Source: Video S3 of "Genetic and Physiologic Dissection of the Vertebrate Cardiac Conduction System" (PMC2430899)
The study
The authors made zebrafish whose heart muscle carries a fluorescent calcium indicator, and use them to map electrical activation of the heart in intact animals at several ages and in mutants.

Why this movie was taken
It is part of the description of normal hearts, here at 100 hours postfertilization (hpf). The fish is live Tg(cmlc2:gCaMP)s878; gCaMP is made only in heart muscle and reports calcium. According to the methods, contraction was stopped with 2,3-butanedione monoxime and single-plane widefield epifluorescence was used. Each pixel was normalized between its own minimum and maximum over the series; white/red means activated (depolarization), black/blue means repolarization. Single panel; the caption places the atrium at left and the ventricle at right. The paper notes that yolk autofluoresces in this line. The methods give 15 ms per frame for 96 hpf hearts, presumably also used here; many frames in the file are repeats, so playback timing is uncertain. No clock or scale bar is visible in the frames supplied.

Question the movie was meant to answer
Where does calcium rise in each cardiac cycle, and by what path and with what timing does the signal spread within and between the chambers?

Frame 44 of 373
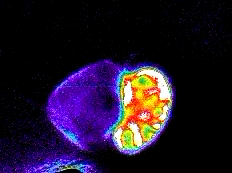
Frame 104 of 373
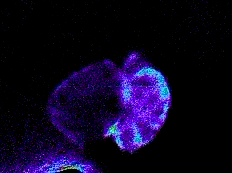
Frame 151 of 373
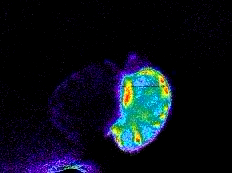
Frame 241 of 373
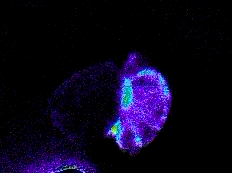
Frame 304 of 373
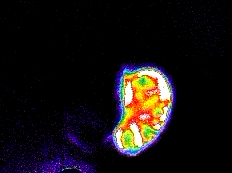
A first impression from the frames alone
The AV strip lights before the ventricle-facing atrium, suggesting a preferred route along the yolk-side atrial wall. Seen: in frames that catch a young atrial wave (43, 85, 127, 265, 307) the yolk-side wall is raised and the strip is already faintly raised, while the atrial dome beside the ventricle is still dark. The dome fills later (44, 53, 138, 275, 318). The notes say only that the strip follows the inflow side. Inference: the impulse may reach the AV junction by a short or fast route along the atrial floor before the rest of the atrium has fired, like a preferential inflow-to-AV pathway. Simpler alternatives are that the strip is just closer to the pacemaker, or is edge-on atrial wall where weak calcium is detected sooner.

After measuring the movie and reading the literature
Early valve-edge signal needs no fast route
In this one four-day zebrafish heart, the yolk-side end of the border between the chambers lights before the upper and middle atrium facing the ventricle, but after the rest of the atrial wall measured, and its timing is explained by lying near the start of the beat rather than by a fast lane.

Two tests that would settle the idea, three-dimensional conduction velocity and ablation of the atrial floor, cannot be run on this movie. What can be tested speaks against a fast route.

In the zebrafish heart each beat starts at the inflow, crosses the atrium, pauses at the atrioventricular (AV) canal and fires the ventricle. The first reader saw the strip between the chambers glow while the ventricle-facing atrium was dark.

That is partly right. The movie holds 150 unique images and eight measurable atrial beats of one heart. With each region scaled to its own peak, the yolk end of the strip, the spur, half-rises 0.49 images before the mid dome and 0.26 before the upper dome, each in 8 of 8 beats. But it is earlier than the neighbouring lower dome in 0 of 8, and earlier than the far-left wall or upper rim in 0 of 8. Brightness misleads the eye: a fixed display level puts the spur two images too early. The lead over the upper dome drops to 4 of 8 under the most extreme colour spacing. The middle of the strip, beside the ventricle, cannot be timed.

Is there a shortcut? Arrival is graded along the floor. At half-rise, apparent speed to the spur is lower than to the lower dome, upper dome, upper rim and far-left wall in 8 of 8 beats from each of three plausible start points. Some results go the other way. The true start is not visible; from two of the three starts the floor itself looks fast, and the mid dome is reached no faster than the spur, so I withdraw any claim of a slow floor. With 20% rise and a stretched colour scale the spur's slowness disappears from those two starts. A uniform speed also fails to predict the late mid dome. Ventricular glow does not set the spur's timing, which stays within 0.46-0.72 images while the ventricle's state varies.

At 48 hpf the AV ring rises after all six atrial regions in 3 of 3 beats, a different age but no sign of a lead.

The paper does not discuss this order, but Fig 4A panels 1 and 9 show it; Figs 2, 3, 6, 7, 9 and S1 add no atrial tract. The nearest outside paper opened, Weber and colleagues, reports slow inflow and AV regions, curvature differences and a smooth ring-like wave at 36-52 hpf. The simplest reading is ordinary spread from a yolk-side inflow, with the spur nearer than the mid and upper dome. That cause is inferred; the order of arrival is what was seen.

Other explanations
1. Display floor and bright or edge-on wall: exaggerates what the eye sees (about 60%), explains all of it (10%). For: fixed level moves the spur two images earlier; mid dome is dimmest (peak 0.57 against 2.42); upper-dome lead falls to 4/8 at gamma 2. Against: mid-dome lead stays 6-8 of 8 at all gammas; adding 1/peak barely changes predictions.
2. Ventricular glow: main cause for the spur under 5%, but it makes the strip's middle unreadable. Against for the spur: ventricular level at onset varied 2.98-4.17 and slope +0.30 to -0.41, while spur half-rise stayed 0.46-0.72.
3. Preferential fast inflow-to-AV route along the floor (about 5%). For: spur precedes mid/upper dome; from starts B and C the floor looks fast; 20% rise with gamma 0.5 gives a fast spur from C. Against: at half-rise spur is slower than four of five regions in 8/8 from all starts at gamma 1; lower dome fires first in 8/8; ring fires last in 3/3 beats at 48 hpf (a different age).
4. A locally late mid dome (about 20% as an addition). For: later than distance predicts in the fits and slower than the spur from C in 7/8. Against: dim and foreshortened, both of which can delay apparent rise.

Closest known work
PMC2430899 (source, opened): Fig 4A-B pictures the same order at 100 hpf, without measured timing.
PMC5747520 (Weber et al. 2017, passages opened; figures not viewed): nearest outside paper. Cell-level 3D calcium maps at 36-52 hpf: pacemaker cells in the sinus venosus, slow proximal atrium and AV canal, inner/outer curvature speed differences, a smooth ring-like wave. Same: ordinary spread from inflow to a slow AV canal. Differs: younger, 3D, no floor-versus-dome comparison at 100 hpf. Left as new here: only per-beat timings of one heart.
Listings only, not opened: PMC3473062, PMC8558220, PMC4459851. Panáková 2010 was searched for and not found.

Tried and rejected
Fixed-threshold onsets (dominated by brightness and leftover signal). Automatic earliest-pixel start (108,141), a dim edge pixel beside the ventricle. Timing of the strip's middle (sd 2.5 images). Automatic colour path, which short-cut to white; replaced by a hand-set order and gamma tests. My first claim that the floor is a slow conductor, withdrawn because it holds only from one of three start points. Speeds in micrometres per second not given: no scale bar and uncertain frame time.

